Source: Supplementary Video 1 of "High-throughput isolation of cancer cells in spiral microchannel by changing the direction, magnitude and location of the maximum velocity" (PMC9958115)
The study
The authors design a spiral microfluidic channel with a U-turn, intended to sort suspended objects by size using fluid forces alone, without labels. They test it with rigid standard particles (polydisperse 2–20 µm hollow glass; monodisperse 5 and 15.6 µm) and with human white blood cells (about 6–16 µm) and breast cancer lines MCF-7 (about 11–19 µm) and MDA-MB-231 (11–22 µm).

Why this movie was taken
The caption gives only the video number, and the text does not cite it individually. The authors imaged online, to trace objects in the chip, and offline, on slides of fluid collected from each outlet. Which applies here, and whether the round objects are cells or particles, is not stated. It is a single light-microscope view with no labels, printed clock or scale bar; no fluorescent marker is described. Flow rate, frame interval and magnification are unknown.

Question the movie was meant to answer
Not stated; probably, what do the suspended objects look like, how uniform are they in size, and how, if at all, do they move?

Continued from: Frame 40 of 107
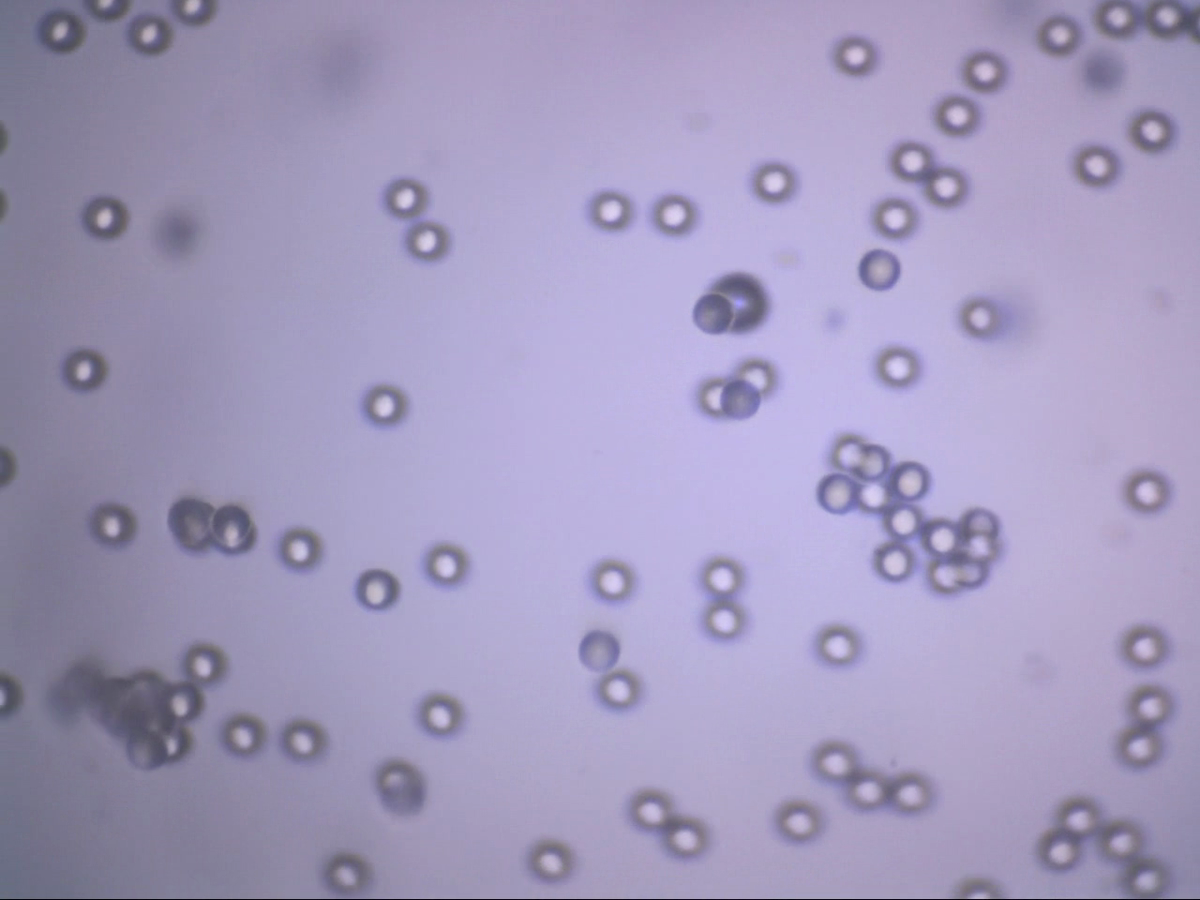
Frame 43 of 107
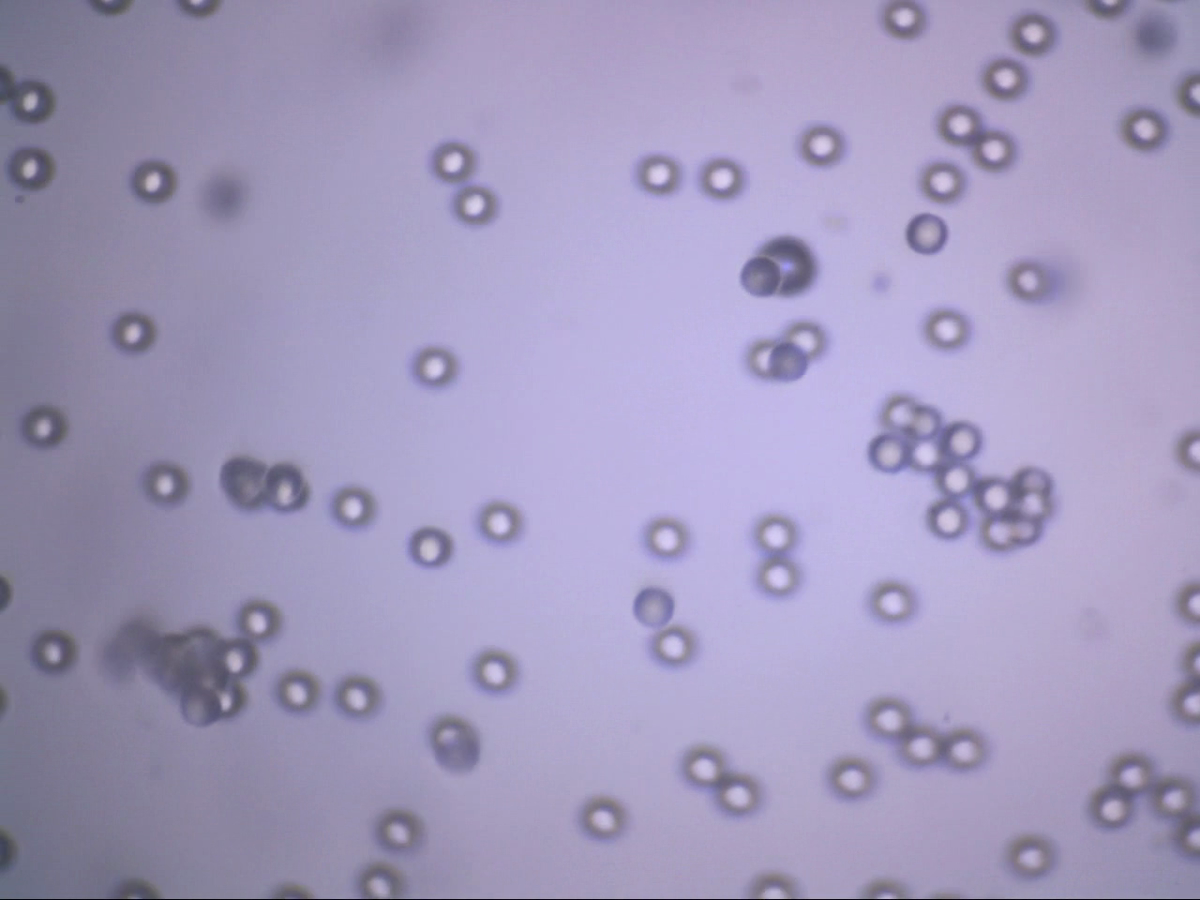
The suspension keeps its arrangement through a second short push of about one and a half body diameters. The slide probably creeps for a frame or two, then jerks in the same direction. The pale bodies stay with the spheres they overlap or adjoin, including those at the wide ring and the close pair. Their steadiness supports the idea that short moves shear the liquid too little to dislodge them, though they may also have settled more firmly since they last slipped.

The dozen-body clump smears only while the camera records the jerk, then shows the same contacts and round outlines, so neither deformation nor rolling is evident. Blurred bodies nearly match the settled layer, with any difference too small to read as flow.

The mottled oval near the dark pile keeps its outline and neither spreads nor crawls. It is the pale body still lying across its sphere, so its apparent size and texture say nothing about a cell. The population's identity remains open, with no size sorting.

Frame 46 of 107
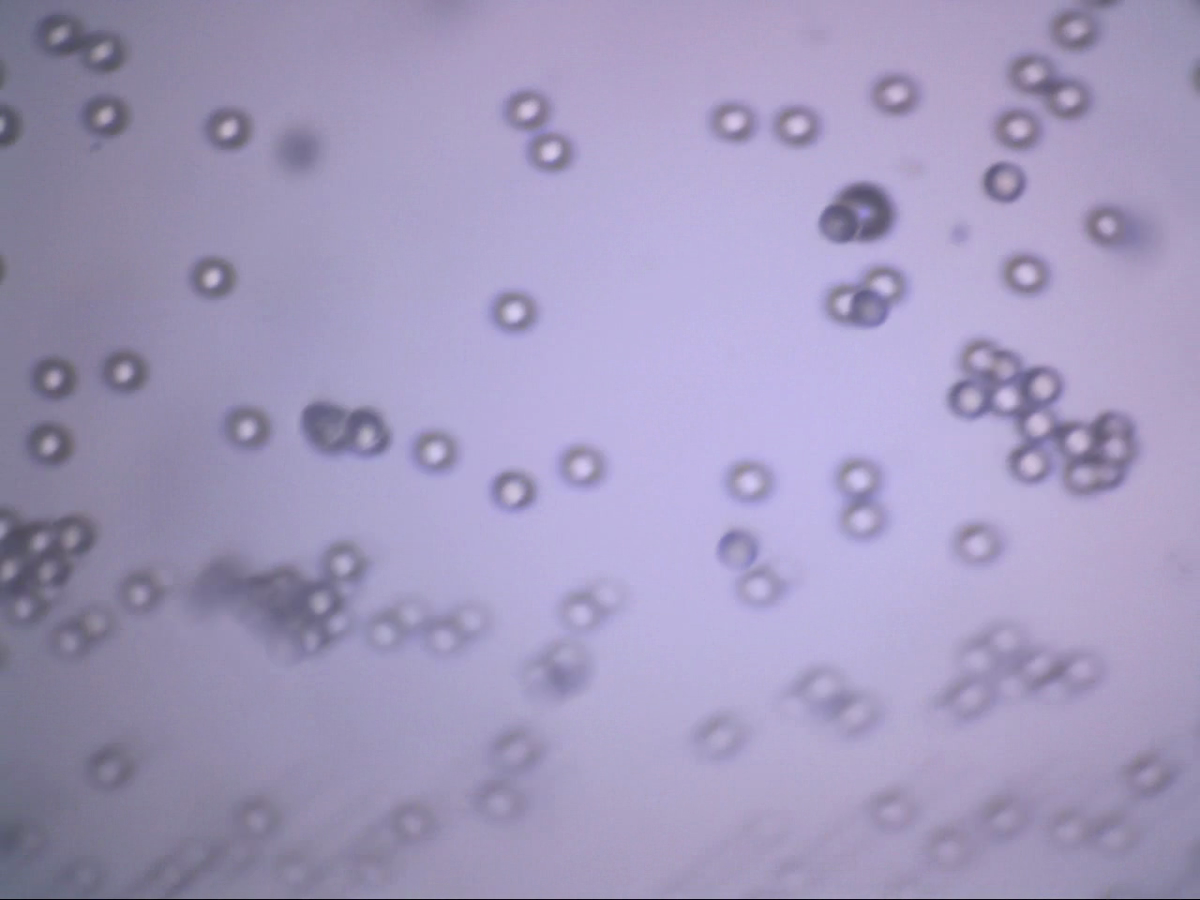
The suspension is being carried into another slide push, not flowing past itself. The settled spheres creep at first, then move farther in each step, together covering a little over two body diameters across most of the field. The wide ring and single spheres travel almost equally, so size still makes no difference. The pale bodies on the ring, across the close pair and against the lower sphere keep their places within about a tenth of a diameter. That fits liquid not yet sheared enough to drag them, but the push is still under way and slip was clearest earlier as jumps ended.

Two blurred bodies lag their neighbours slightly in the same direction, which weakly supports liquid moving differently at other depths.

Another dense, overlapping group enters beside the dark pile, so the dozen-body clump is not an exception. Sticky cells or settled particles could both produce it. The doubled chain and the pale body overlapping its sphere were recorded during the jerk, so their outlines cannot show deformation or division.

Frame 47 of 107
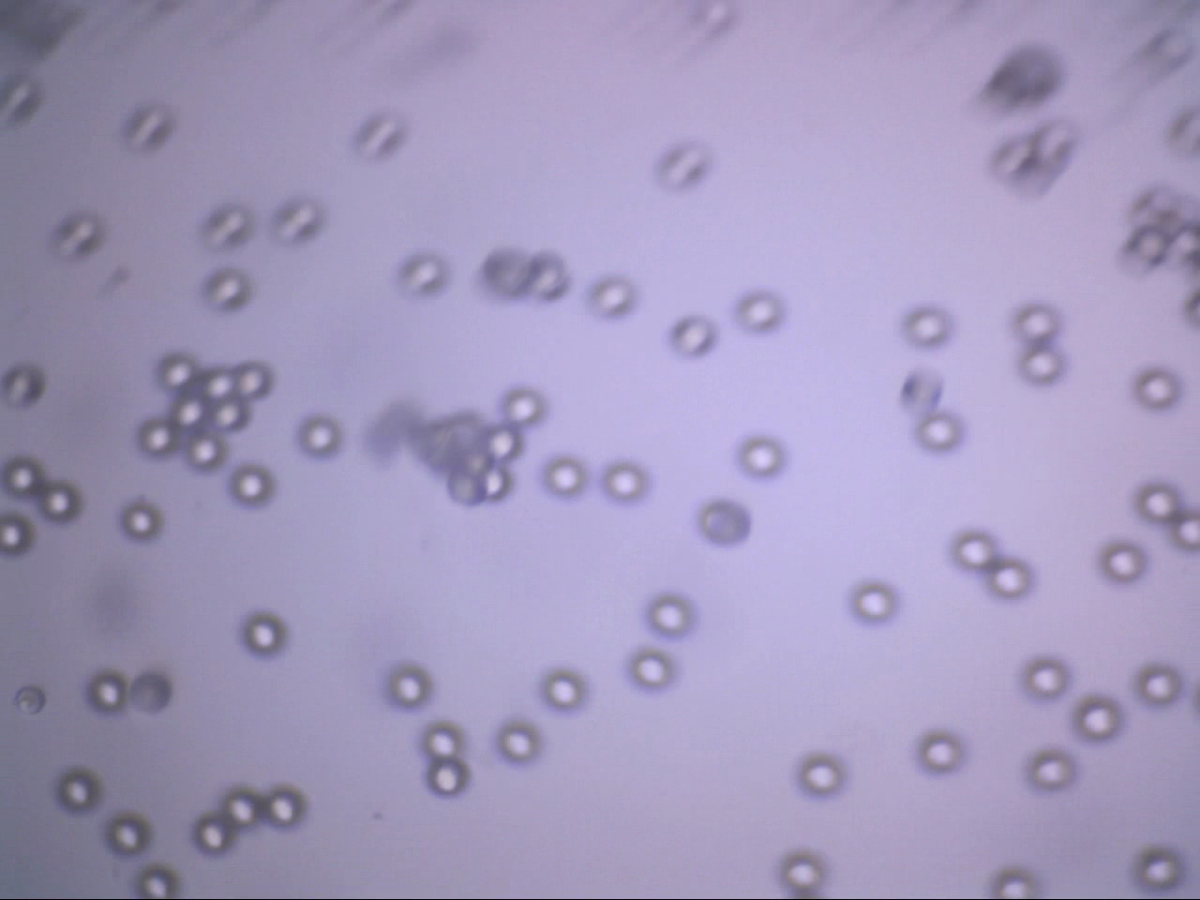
The suspension is carried a long way as one population: this push moves the settled bodies about five to six diameters, most likely because the slide is sliding faster. Clump, close pair and chains keep their formation. The loose bodies answer in opposite ways. One strongly blurred body, caught while the slide is still moving fast, lags nearby spheres by most of a diameter. The pale body lying partly across a sphere, where the glass has nearly halted, has instead ridden forward until it almost covers it. Lag during the move and overshoot near the stop are what liquid of finite inertia would give, and neither needs swimming. The pale body against the lower sphere shifts forward by little more than a tenth of a diameter, so bodies differ in how firmly they sit.

With the two outlines nearly coincident, that overlap now looks like a single rounded, slightly larger body with a textured interior. Its earlier two-part outline shows that it is still two bodies, so it does not favour a cell.

The group beside the dark pile is about seven touching bodies, and a newly exposed small, thin-rimmed body shows the sizes are not wholly uniform. No size sorting is evident.

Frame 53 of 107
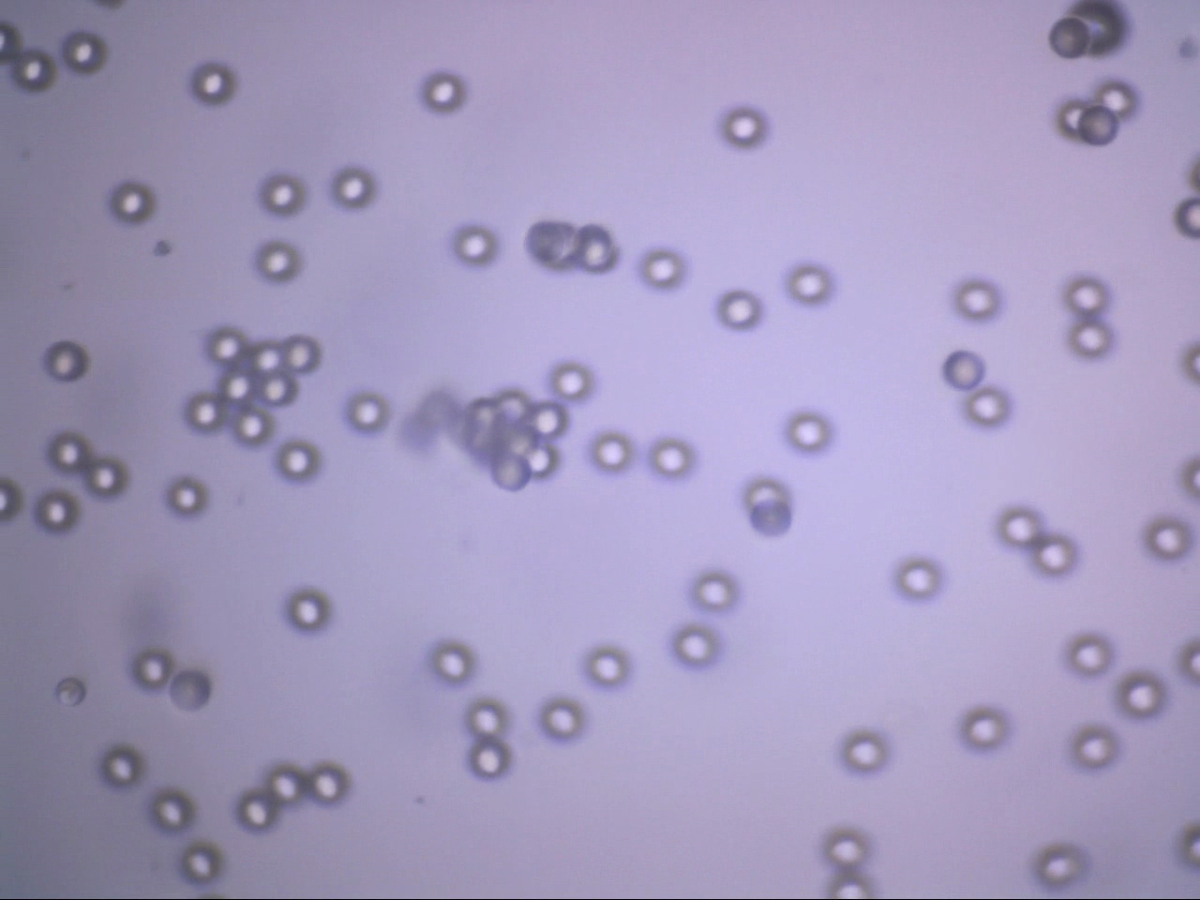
The suspension is coming to rest after the fast push, and the loosely held bodies slip back just as it stops. In one frame, while the settled spheres move only slightly, a pale body beside a sphere near the small body drops about half a diameter relative to it. The small body, a pale body at the dark pile's edge and a very blurred one at another depth shift in roughly the same direction, then nearly all hold. The pale body against the earlier lower sphere, which had barely moved, simply regains its old offset. The shift runs against the slide's travel, so it is a brief recoil of the liquid rather than swimming.

The same recoil uncovers the overlap: the pale body that had ridden over its bright-centred sphere falls back by about half a diameter, and two round outlines reappear. The dark pile likewise shows separate round outlines, so much of it is stacked bodies; it is a different object from the ragged aggregate seen at the start.

Afterwards everything creeps about one diameter together, too gently to disturb the contacts. Nothing sorts by size, and cell or particle stays unresolved.

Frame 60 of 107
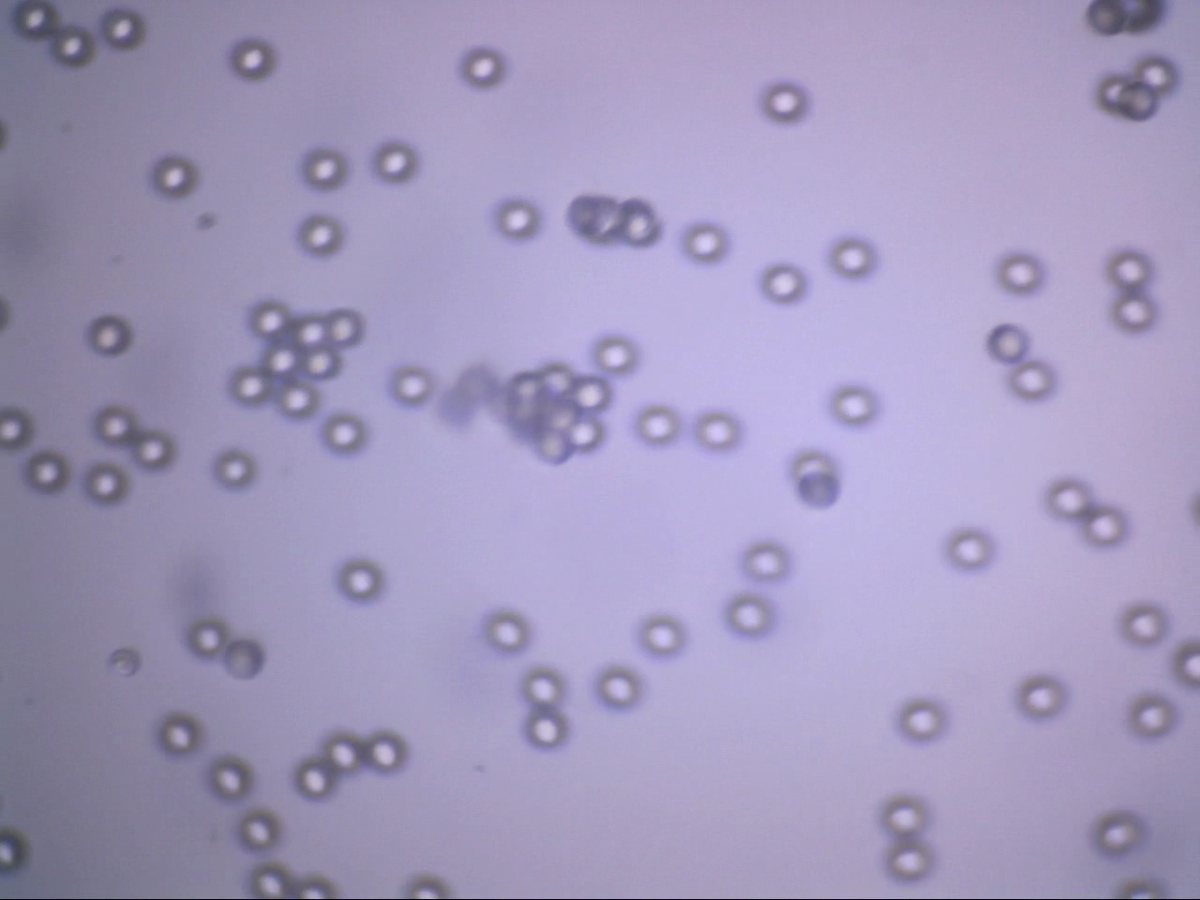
The suspension keeps its arrangement through a hesitant restart of the slide: the bodies creep, nearly pause for a few frames, then move in a brisker step, about one to one and a half diameters in all. The larger shift lower in the view comes from rows being read in turn while the slide accelerates, not from faster flow there.

Every pale body that can be followed, next to the small body, on the close pair and at the dark pile's edge, stays in register with its neighbours. Stopping after a creep therefore drags nothing visibly, so the earlier slips probably needed a stop from faster motion. During the pause no body wanders, which fits objects too large for obvious Brownian jitter and argues against swimming.

Two pale bodies, one against a lone sphere and one next to the small body, slowly gain a brighter centre, while the settled spheres' contrast hardly changes until motion smear dulls everything in the last frame. The loose bodies are probably sinking toward the settled layer, though a slight focus change could contribute. This modestly supports pale and bright bodies being one kind at different depths. Cell or particle remains unresolved.

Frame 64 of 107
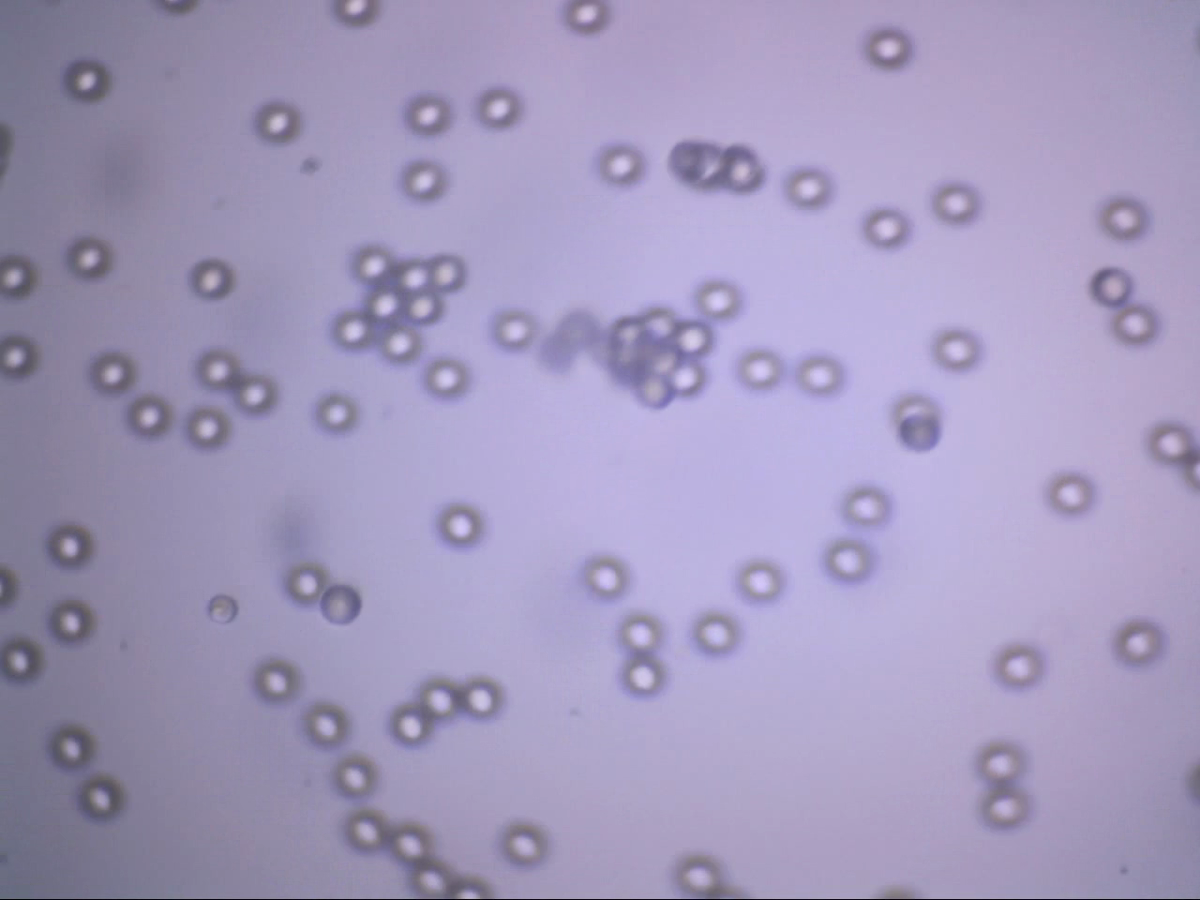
The suspension keeps its arrangement through another stop-start slide push: it moves about half a diameter, slows to a fifth of a diameter per frame, then speeds up over the last two steps, nearly three body diameters in all. The seven-body group, dark pile, small body and wide ring all travel almost equally, so size and clustering still make no difference. The pale bodies stay within about a tenth of a diameter of their partners through the slowing, which supports the idea that slip needs a stop from faster motion. The push is still under way, so that test is not finished.

During the lull, pale bodies on the close pair and at the dark pile's edge show crisp, round rims, with bright centres of other bodies visible through some of them. They are therefore transparent bodies lying at another height, not flattened or fused. The pale body next to the small one continues to gain a brighter centre without changing width, while the settled spheres soften slightly, so a slow focus change or continued sinking is probably at work. Cell or particle remains unresolved.

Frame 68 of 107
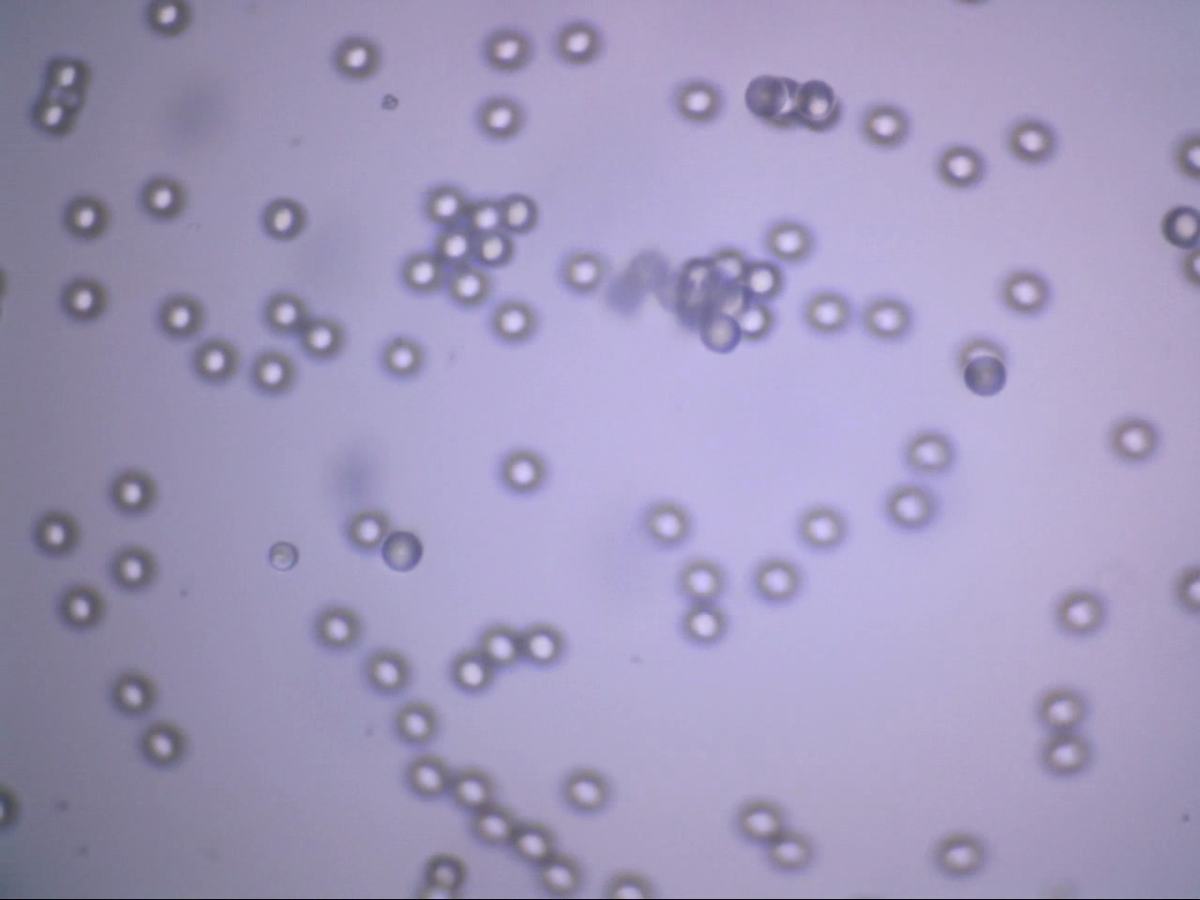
The suspension keeps its arrangement while the slide is probably pushed in uneven steps, roughly four- to eight-tenths of a diameter per frame without a real halt, covering about two diameters in all. The pale bodies next to the small body, over the right-hand sphere and at the dark pile's edge stay in register with their neighbours through the changes of pace. This agrees with slip needing a stop from faster motion, but only weakly, because the slide never moves fast or stops here. Even the faint, deeply blurred bodies keep pace, so the liquid at their depth is probably being carried along almost fully.

The small body travels as far as nearby full-sized ones, so nothing sorts by size. A five-body chain and a tight group of about three come further into view, adding to the evidence that contact is common. The pile's pale body regains a crisp, round rim as smear fades, without having changed shape. Cell or particle remains unresolved.

